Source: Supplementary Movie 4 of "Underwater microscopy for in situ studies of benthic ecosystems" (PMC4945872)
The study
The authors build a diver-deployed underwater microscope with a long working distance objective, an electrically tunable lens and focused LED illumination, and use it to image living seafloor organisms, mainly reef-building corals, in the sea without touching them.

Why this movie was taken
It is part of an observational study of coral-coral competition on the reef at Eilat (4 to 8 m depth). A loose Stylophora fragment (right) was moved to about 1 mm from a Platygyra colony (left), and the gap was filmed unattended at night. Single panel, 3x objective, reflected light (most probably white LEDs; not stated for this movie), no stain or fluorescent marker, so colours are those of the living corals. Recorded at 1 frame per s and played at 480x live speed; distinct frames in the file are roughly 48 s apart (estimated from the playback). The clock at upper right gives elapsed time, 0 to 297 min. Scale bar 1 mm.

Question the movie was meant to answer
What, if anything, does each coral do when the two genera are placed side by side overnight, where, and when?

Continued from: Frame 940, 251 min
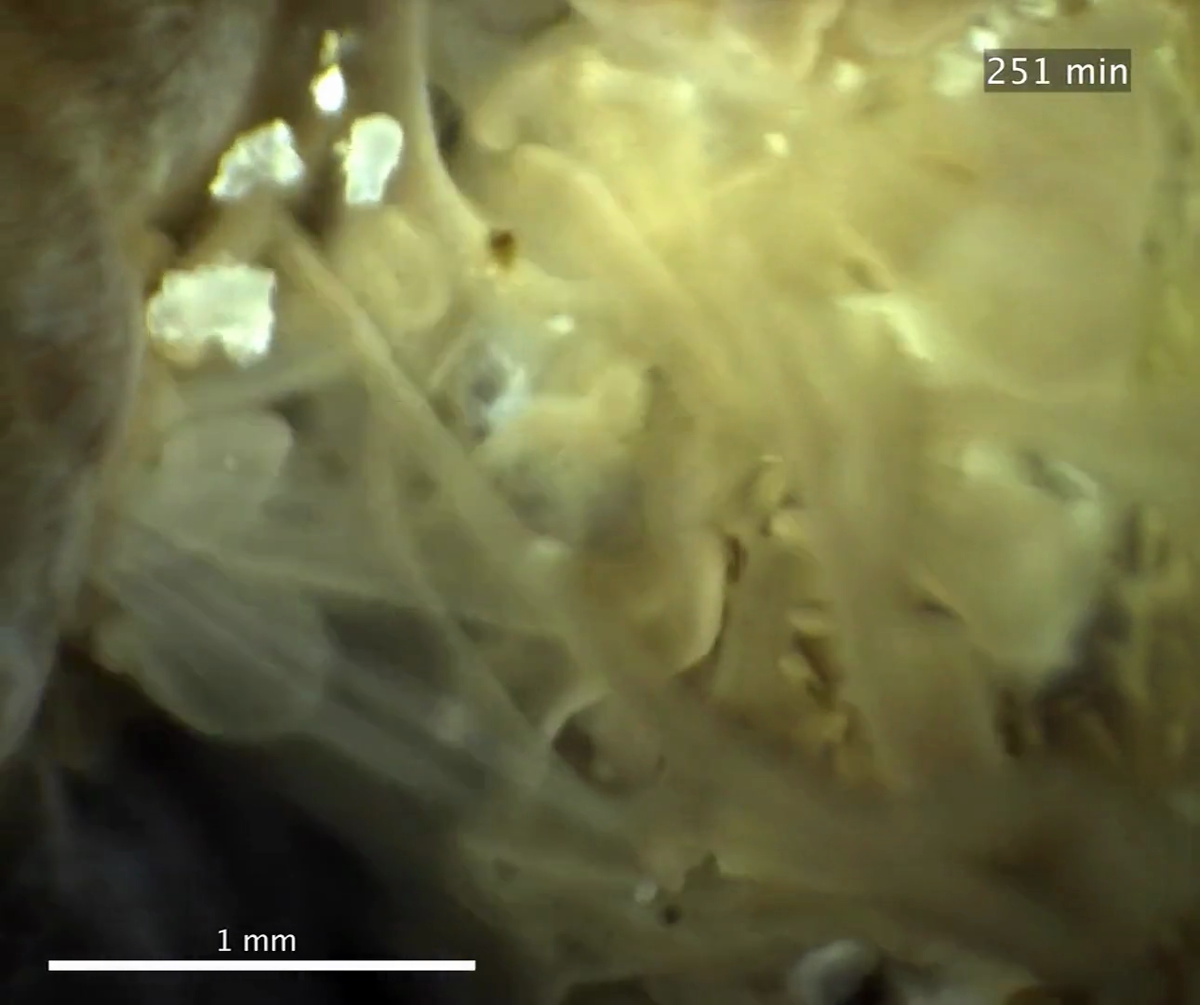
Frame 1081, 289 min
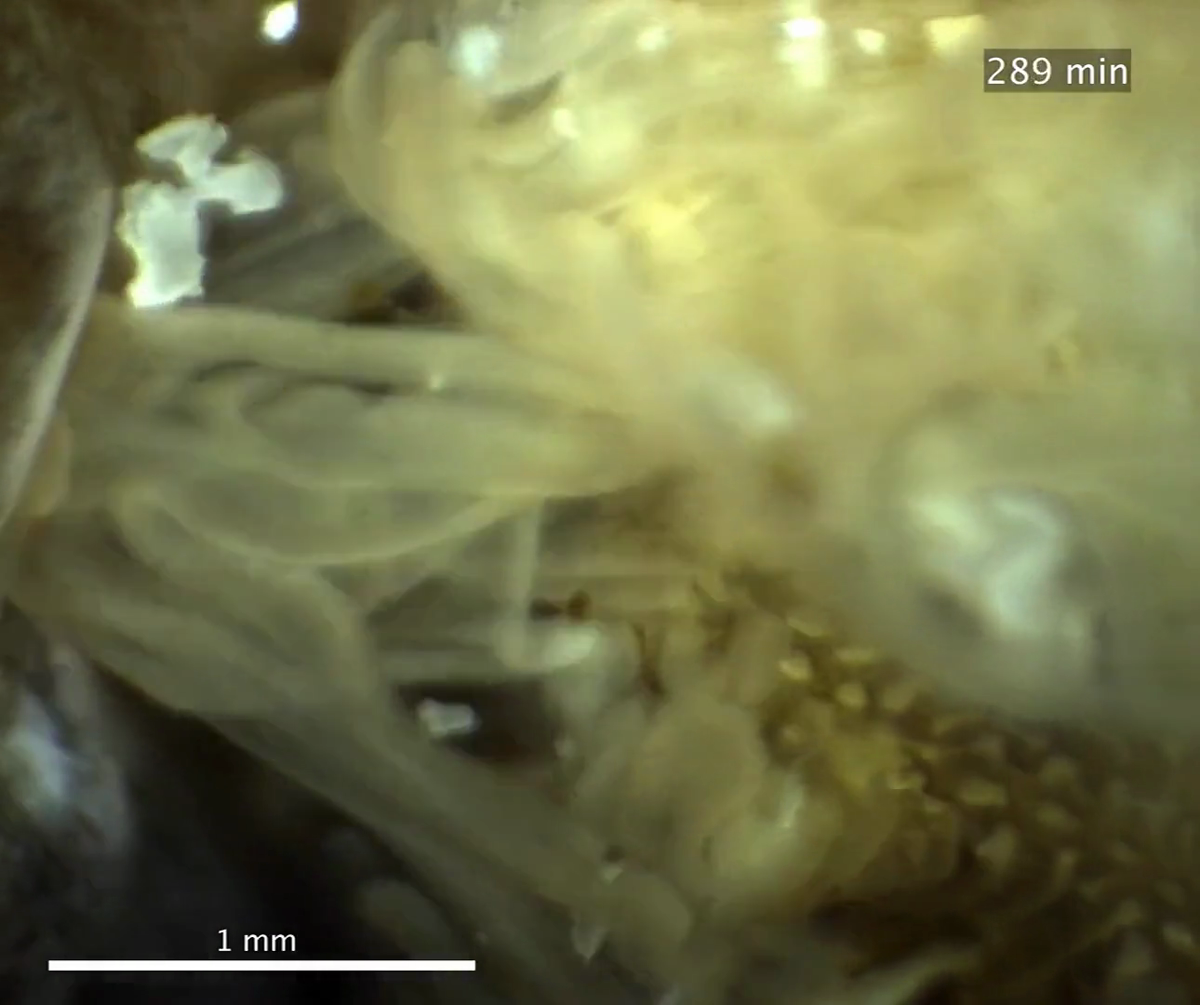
Platygyra keeps its digestive filaments working on Stylophora, re-laying them rather than withdrawing. Long cords slant across the gap, the lower ones until about 265 min and an upper oblique one for longer. From about 272 to 276 min a separate, round-ended loop almost 1 mm long lies along Platygyra's margin, probably freshly extruded filament. By 289 min thick cords and thin sheets form a bundle straight across the gap, converging on that margin as attached mesenteries would. Platygyra's edge then draws back about 0.1 mm, yet the coils stay on Stylophora, so only the margin is contracting.

As the lower cords shift after 270 min, a broad patch of Stylophora's surface reappears, with pale bumps set in brown, pigmented tissue. Pigmented tissue therefore survives more widely than my "ridged remnants" implied. The bumps may be skeletal spines under thinned tissue. Farther inside, a white, hollowed patch brightens by 257 to 263 min and persists. It sits where the inner polyp's swollen crown was covered, so it is probably what remains of that polyp: bared skeletal partitions, or swollen, dying tissue and mucus. No polyp visibly reopens.

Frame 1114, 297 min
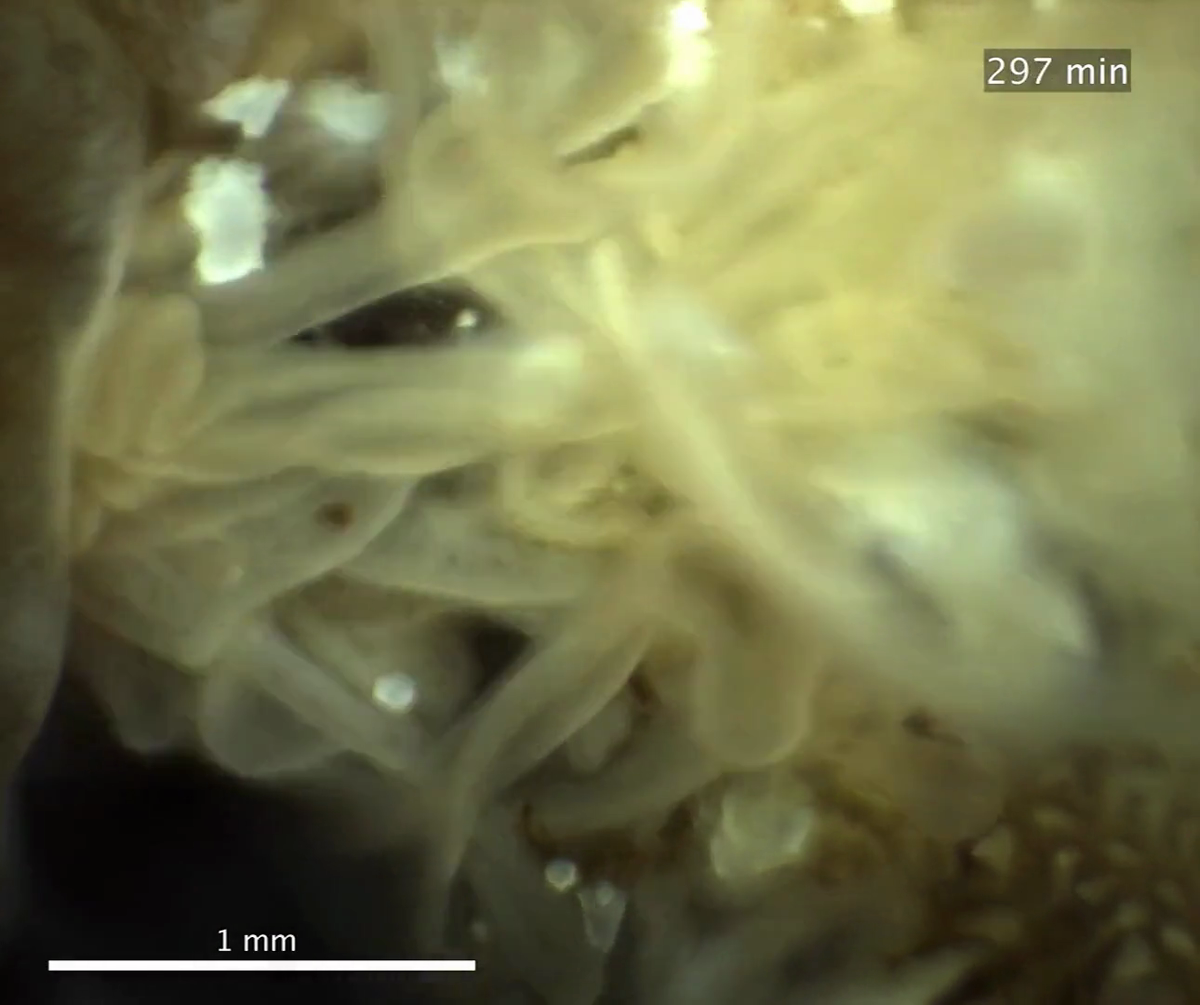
Platygyra is still attacking as the recording ends, re-laying its filaments rather than pulling them in. Its margin swells back by about 0.15 mm, carrying its particles and reversing the last withdrawal. A pleated, brownish cluster comes into view there, clearest at 297 min, with cords and thin sheets fanning out from it. Folded filament emerging on its mesenteries would look like this, making it the best candidate yet for the exit site.

The long oblique band across the lower gap gives way, via a broad loop at 290 min, to shorter interlaced tubes by 292 to 294 min. These cover much of the re-exposed Stylophora patch. Another cord, bent at 290 min, straightens beside the pale hollow. Brown granules ride among the sheets, and one lies about 0.3 mm nearer Platygyra at 297 min than any did at 294 min. Positions jump both ways between frames and two granules are present at 296 min, so steady carriage of tissue debris or algae toward Platygyra is not established; shifting cords would move them too.

Stylophora reopens no visible polyps. Its uncovered edge keeps brown tissue between pale bumps, so overgrowth is clear, but complete digestion is not shown.

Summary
Each coral is a sheet of connected polyps that can inflate with seawater, contract by muscle, and push gut mesenteries outside the body. Stylophora began with its polyps apparently retracted. By 19 to 37 min they had opened, and from about 43 min a marginal polyp repeatedly probed the gap. At 129 to 146 min its tentacle tips apparently pressed against Platygyra, whose margin swelled and withdrew, probably by moving internal fluid. A strand and then a translucent sheet joined Platygyra to the bunched polyp from 163 to about 178 min; this may have been a first filament on its mesentery, though mucus is possible.

From 183 to 185 min round-ended cords crossed the gap, and by 202 min coils covered Stylophora's edge. They are very probably Platygyra's mesenterial filaments, a tissue rich in stinging cells and digestive enzymes (PMC11269664). The border polyp under them shortened by about half a millimetre by 193 min. An inner polyp bunched by 202 min and had withdrawn its tentacles by 209 min. White lobes reappeared in its cup from about 218 min, but filaments lapped over it by 228 to 230 min and covered most of the visible colony by 251 min. They were still being rearranged at 297 min.

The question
Platygyra attacked with what are very probably mesenterial filaments, extending them from its facing margin onto Stylophora from about 184 min, with a possible first attempt at 163 min. Stylophora probed earlier, then retracted; it showed no identifiable filaments or effective counterattack. The movie answers clearly that an asymmetric overgrowth occurred, and where and when. The 143 and 181 min frames show tentacles in the gap, 203 min shows coils on Stylophora's edge, and 297 min shows cords fanning from Platygyra's margin.

It answers only partly how the attack harms Stylophora. The exit opening, stinging and complete digestion are unresolved, and brown tissue survives in places. A companion movie helps with the cause. Platygyra also put out filaments beside a bag of brine shrimp and beside Galaxea, but none appeared over 249 min facing a colony that looks like another Platygyra. That suggests a response to what lies opposite, but each case is a single run.

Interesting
1. Stylophora's inner polyp withdrew about 20 minutes before filaments visibly lapped over its cup. A colony-wide nerve signal or diffusing chemicals could explain this. Its open tentacle tips had been within about 0.3 mm of the coils at 191 to 194 min, however, so direct touch is not excluded, and lobes later re-emerged beside the filaments. The timing is fairly secure, the cause is not. Cutting the intervening coenosarc, or applying water from an attack to an intact colony, would separate them.

2. Platygyra's attack followed nearly an hour of apparent tentacle contact, and its margin was already reshaping before that. In the companion movie, filaments beside brine shrimp appeared within about 45 min, and beside Galaxea only around 200 min, after a Galaxea tentacle had lain close to or against the colony. Food cues may act quickly while a rival is recognised only by touch. Confidence is low. Mesh barriers, fake tentacles, lone colonies and different start times would test this.

3. White material remains where the inner polyp was covered, while pigmented tissue survives between the bumps at the edge, so digestion may be patchy and fall first on polyps. Carriage of food back to Platygyra is not shown: brown granules moved erratically near the end, and one earlier granule stayed within about 0.2 mm for some 35 min. This is speculative. Isotope-labelling Stylophora, then checking Platygyra for label, and histology under the filaments would test it.

